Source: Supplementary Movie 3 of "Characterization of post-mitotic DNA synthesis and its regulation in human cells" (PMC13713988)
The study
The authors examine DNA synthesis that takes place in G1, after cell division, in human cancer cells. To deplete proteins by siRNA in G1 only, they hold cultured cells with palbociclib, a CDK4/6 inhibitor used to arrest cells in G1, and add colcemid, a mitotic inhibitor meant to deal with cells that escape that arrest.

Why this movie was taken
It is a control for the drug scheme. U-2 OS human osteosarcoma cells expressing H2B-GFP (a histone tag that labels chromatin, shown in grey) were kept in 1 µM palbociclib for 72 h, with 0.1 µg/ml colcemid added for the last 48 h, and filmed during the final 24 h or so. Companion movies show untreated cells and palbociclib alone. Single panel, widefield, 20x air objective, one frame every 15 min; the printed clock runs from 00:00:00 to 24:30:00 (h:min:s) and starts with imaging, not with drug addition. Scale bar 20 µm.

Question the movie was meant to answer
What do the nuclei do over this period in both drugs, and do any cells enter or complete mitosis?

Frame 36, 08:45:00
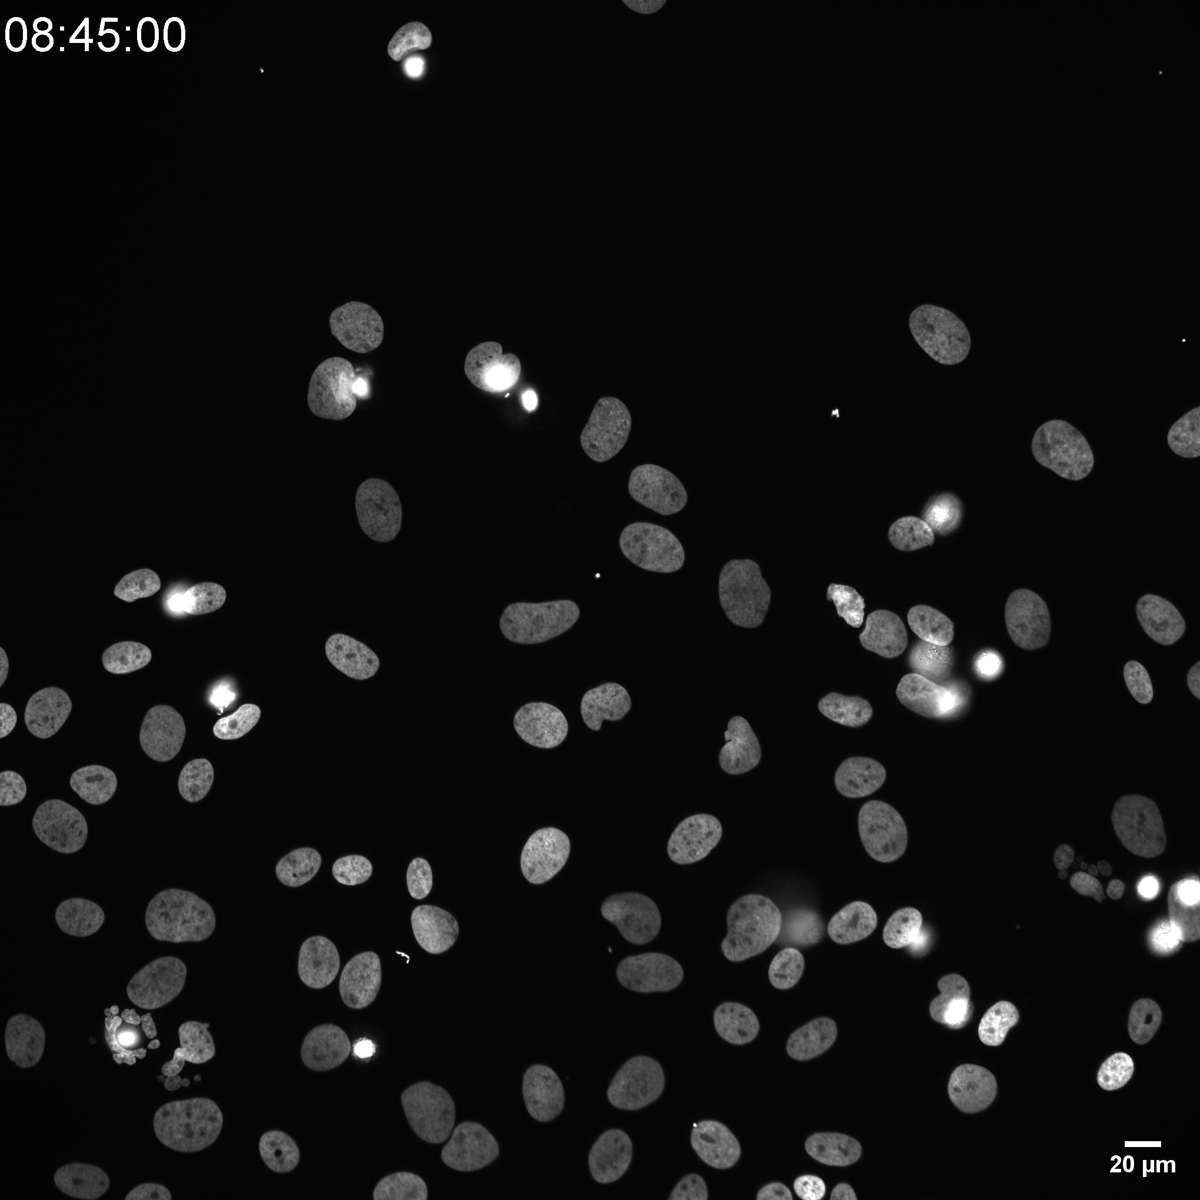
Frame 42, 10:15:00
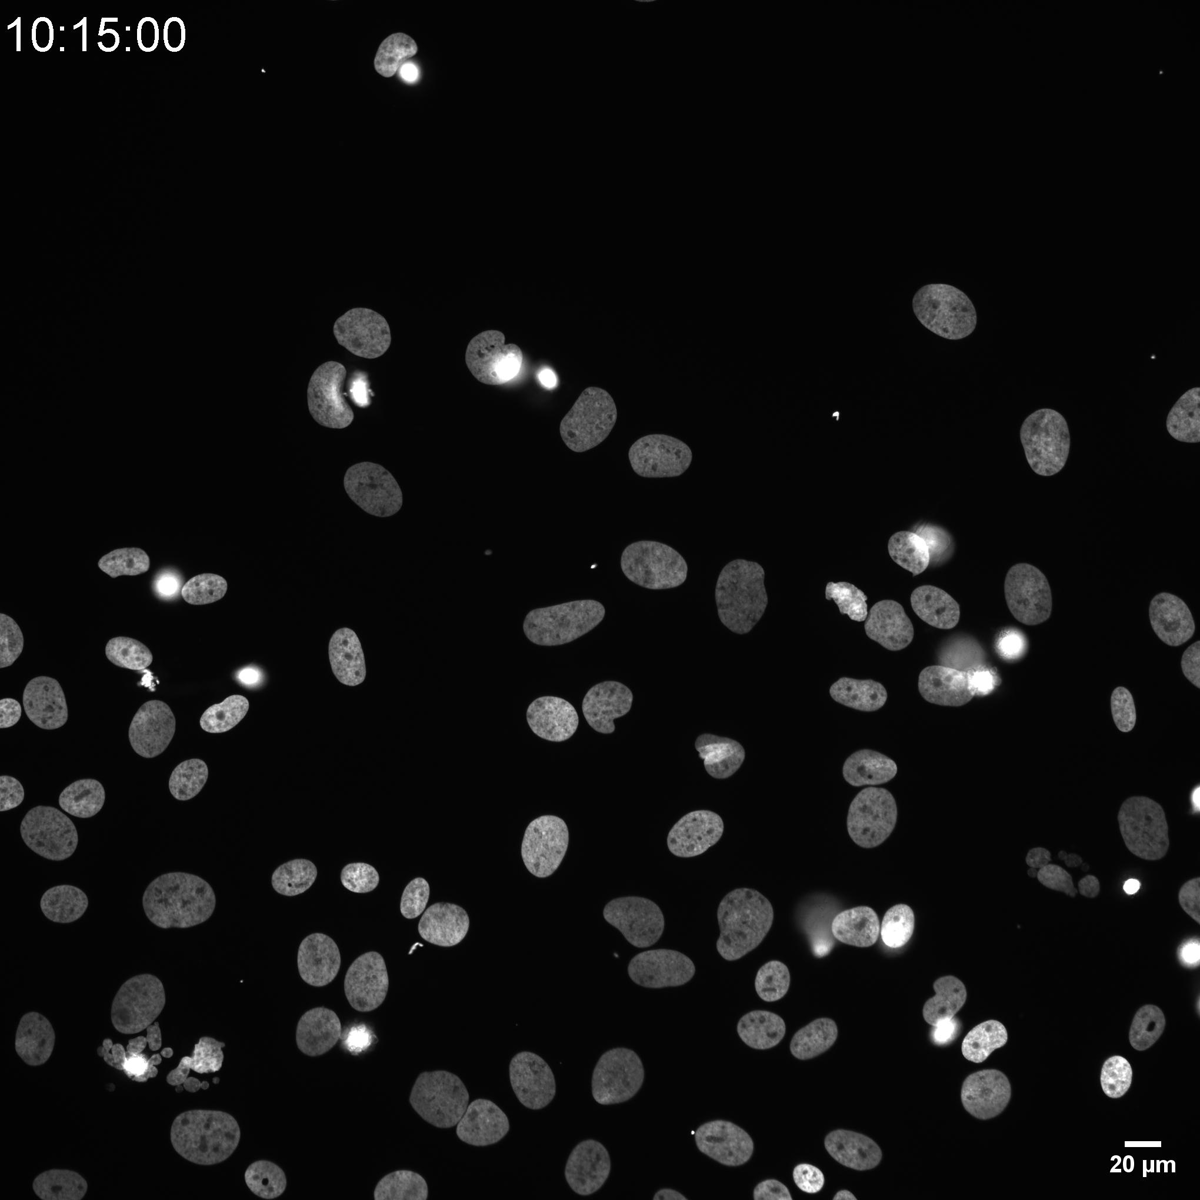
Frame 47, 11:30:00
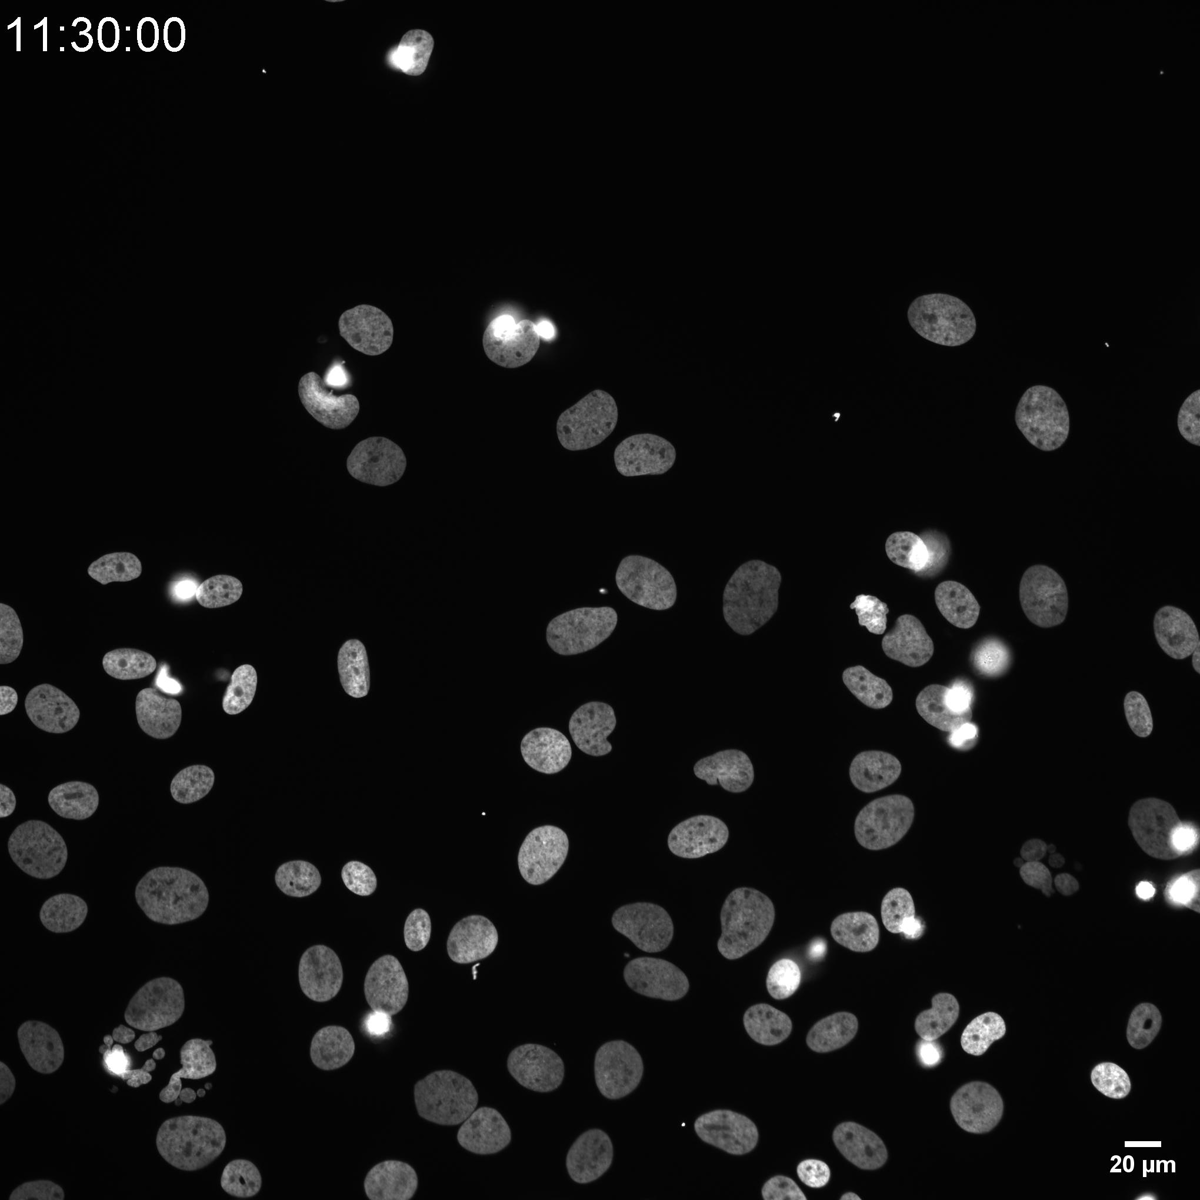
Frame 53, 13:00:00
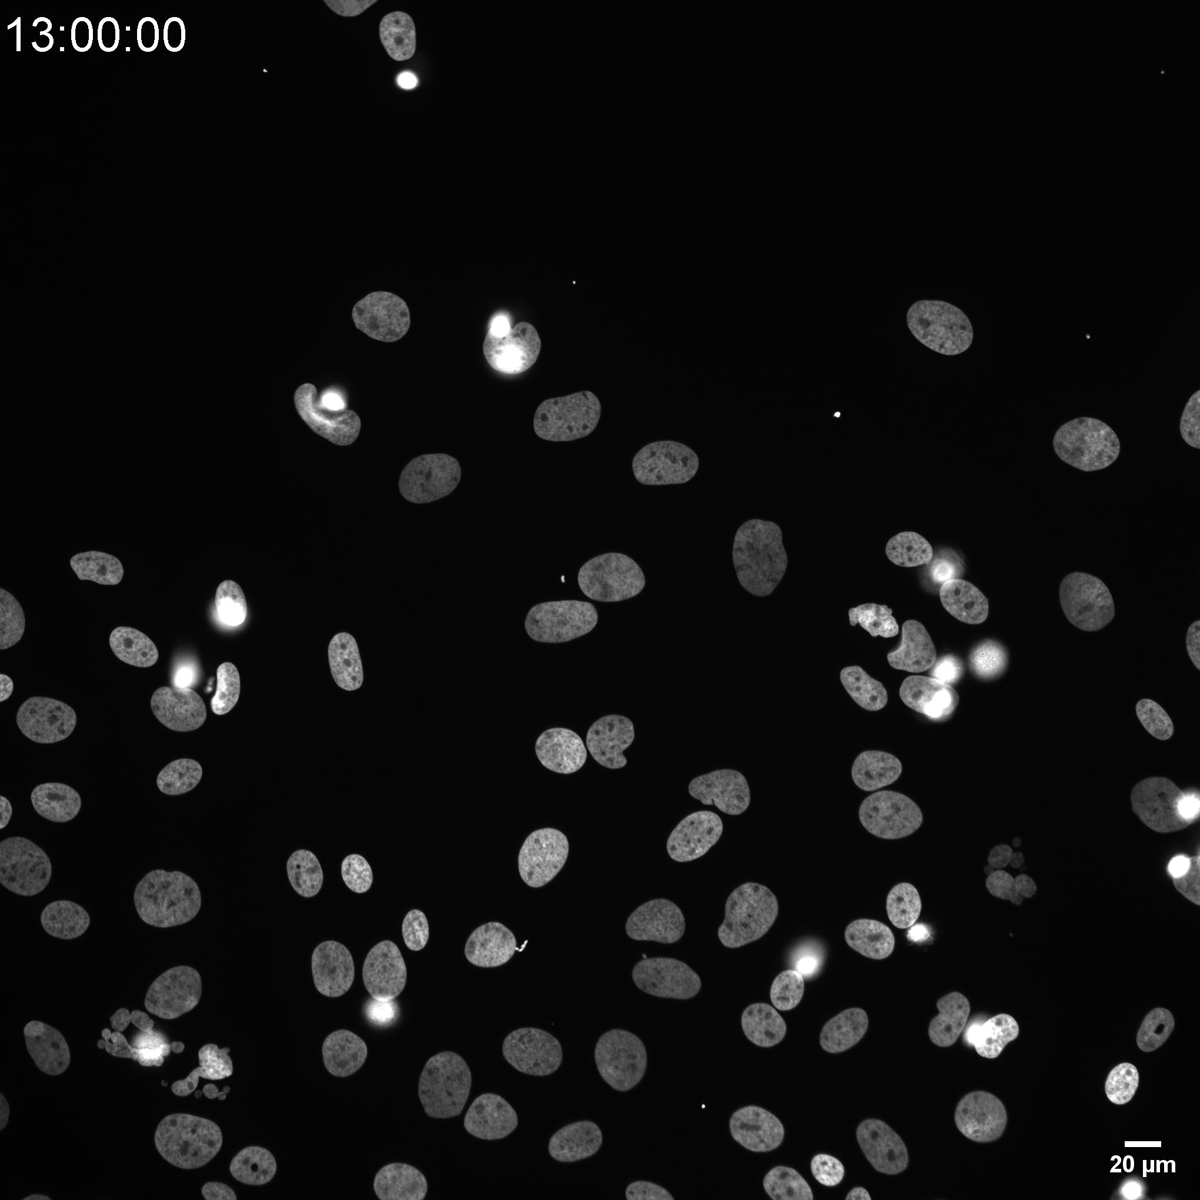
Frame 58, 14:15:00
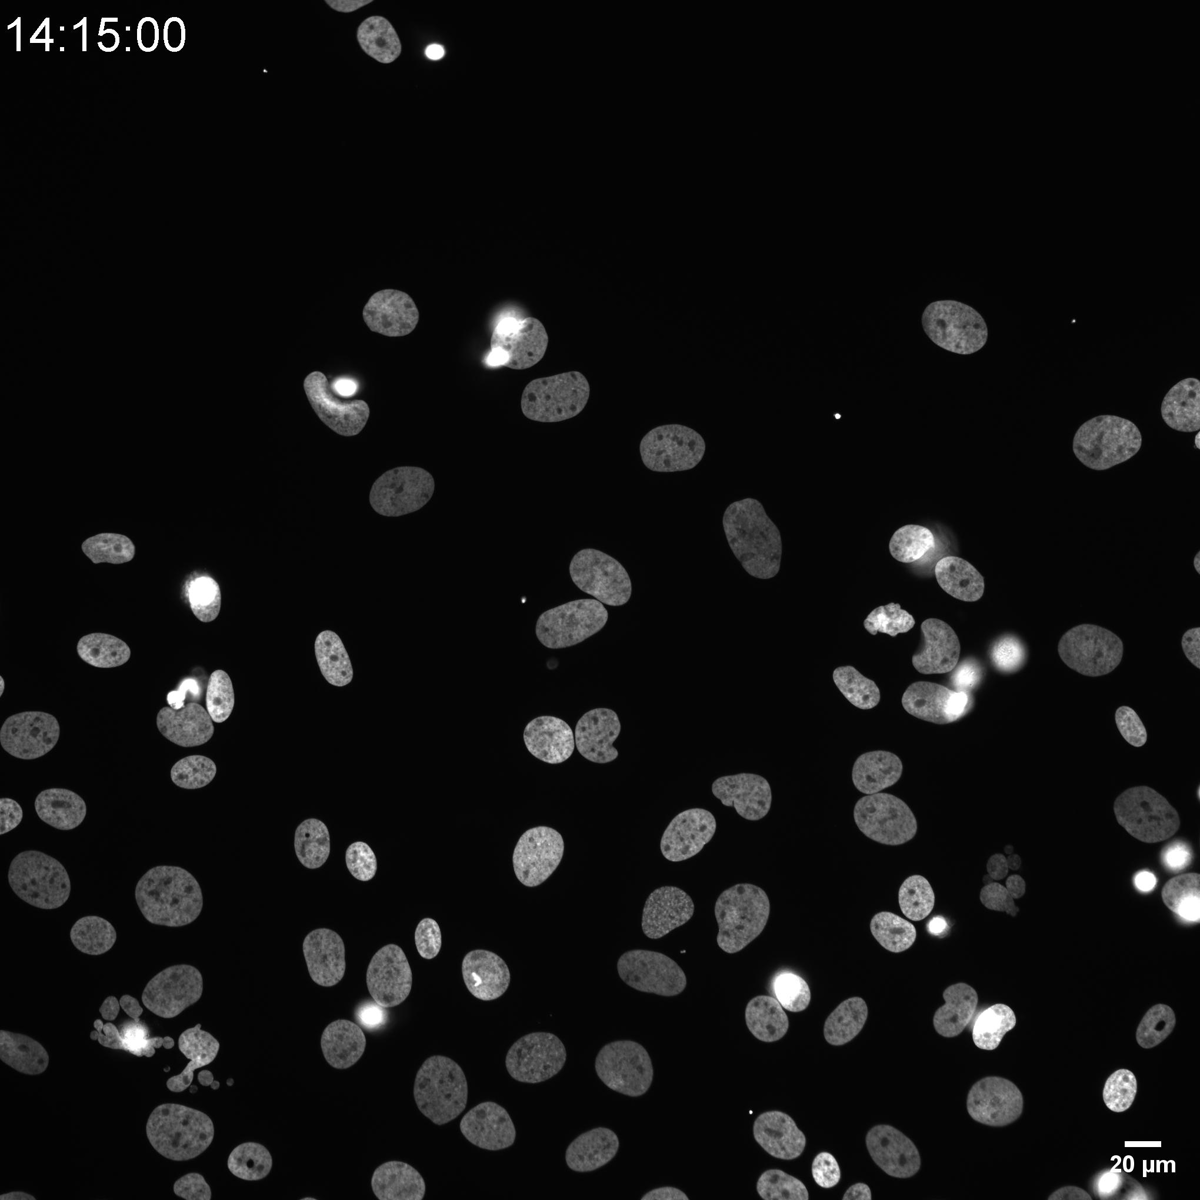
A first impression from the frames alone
Arrested chromatin is pulled into two unequal bodies tens of µm apart, rejoins, then forms a C-shaped nucleus. Seen: condensed chromatin lengthens, thins to a bridge by 09:45, appears as two bodies about 55 µm apart at 10:15, and lies together again by 11:30. It opens as a C-shaped nucleus with small satellites at 14:30. Established: microtubule loss releases GEF-H1 and raises RhoA contractility in other cells. Inference: without a spindle, cortical contraction or traction by neighbours may carry chromosomes into a large lobe that later retracts, a reversible cytokinesis-like constriction that would scatter chromosomes and seed micronuclei. The neighbour overlapped by one body makes identity less certain.

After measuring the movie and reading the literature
Arrested cell splits its chromosomes, then regathers most
In one cancer cell stuck in division by a spindle poison, the chromosomes stretched into two clumps about 58 µm apart, came mostly back together within about 75 minutes, and about three hours later a C-shaped nucleus with small extra nuclei appeared in the same place.

The cause of this event cannot be tested here: the movie shows chromatin only, every 15 min, and it is the only colcemid movie. What follows describes one cell, 1 of 3 followed from mitotic entry.

A U-2 OS nucleus that escaped the palbociclib arrest condenses at frames 30-33 and is a compact mass at 08:15. About an hour later it lobes, and at 09:45 it is drawn into a continuous chromatin bridge. By 10:15 there are two bodies 57.8 µm apart, a large blurred one on the right and a small ragged one on the left. At 11:15 most of the right body streaks left, and by 11:30 one main mass lies there. Dim fragments remain on the right. From 14:15 a C-shaped nucleus is seen, with round satellites that persist. The first reader's sequence is confirmed, except that chromatin shuttled right and back and regathering was incomplete.

Are these two cells? A faint strip joins the bodies at 10:15-11:00, 7-8 grey levels over 5, with background on both sides; glare fades by 30 px. It is bowed away from the straight line between centroids, and was found by scanning. Bright area is similar before and during the split, but 20-29% lower at 11:15, and saturation limits this check. Jumps of 30-41 µm fall between single frames, and the halo at frame 57 breaks direct tracking to the final nucleus. One cell remains the best reading.

Reversible contraction of a poorly rounded cortex explains the reversal best. Pulling by neighbours is the main rival, and the right-hand neighbour did move about 11 µm. Myosin, RhoA, GEF-H1 and membrane were not imaged.

Of the other two followed cells, one lobes briefly and one stays compact, in the frames viewed. Mitoses sampled in the two poison-free movies ended as separate nuclei, which does not test repeatability.

The source text passages, peer-review file, and Supplementary Fig. 4 do not report the event. The reply to reviewers says no cells exit mitosis and enter G1; this cell appears to exit undivided.

The kind of event is known. In RPE1 cells given vinblastine and an Aurora B inhibitor, stretching detaches chromosomes that form micronuclei; without Aurora B inhibition there was no noticeable deformation. That speaks against colcemid alone being enough, and is also what would make this case new. One cell cannot decide. Membrane and myosin imaging at 1-2 min, with and without Rho kinase inhibition, would.

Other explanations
1. Two cells or a passing corpse, about 8%. For: corpses are common, one 41 µm jump, area drop at 46. Against: chromatin bridge at 40, return streak at 46, strip between bodies, no other candidate body in the crop.
2. Passive stretching by neighbours or retained adhesions with recoil, about 17%. For: nuclei touch each body, one is indented, and the right-hand nucleus itself moves about 11 µm between frames 41 and 46. Against: chromatin moves 30-41 µm in single steps. Not excludable without a membrane marker.
3. Residual spindle, anaphase and furrow regression, about 5%. Tubulin was not imaged. Against: ragged unequal bodies, no plate, reversal, and a compact bright mass for about 2.5 h more.
4. Furrowing at mitotic exit, a timing variant of contraction. Disfavoured: a nucleus appears only about 3-4 h after the split.
5. Apoptosis. Disfavoured: nucleus and satellites persist at least 4.5 h.
6. Glare as the source of the strip: not supported by radial falloff and two-sided profiles.

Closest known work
PMC12750452, opened by keyword passages, is nearest. Same: histone-labelled cells arrested by a microtubule poison stretch and bleb, chromosomes become distanced from the main mass, and micronuclei follow exit. Differs: RPE1 in vinblastine plus Aurora B inhibitor, with no noticeable deformation reported without Aurora B inhibition; here U-2 OS in colcemid plus palbociclib. Left as new: one cell with a split of about 58 µm that mostly reverses, with no Aurora B inhibitor added (Aurora B activity not measured).
PMC3763371, opened by keyword passages: Ect2, RhoA, Rho kinase and myosin II in mitotic rounding; machinery only.
Not opened, search openings only: PMC2938347 (goat oocyte protrusions), PMC2705188 and PMC13559774 on microtubule drugs and contractility, PMC7814194 (fission yeast nuclear displacement).

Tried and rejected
Glare as the source of the strip: tested, not supported. Repeats in Movie 3: one followed cell lobes briefly around frames 20-24, another stays compact in the frames viewed; a third, already arrested at the start, becomes two-part only at exit (frames 26-27), so it is not counted. Automatic bright-blob counts mix corpses, bright interphase nuclei and mitoses, so they give no mitotic rate. Seven searches and a further targeted one found one close analogue; wider literature outside the open part of PubMed Central was not tested, so absence in print is not claimed.

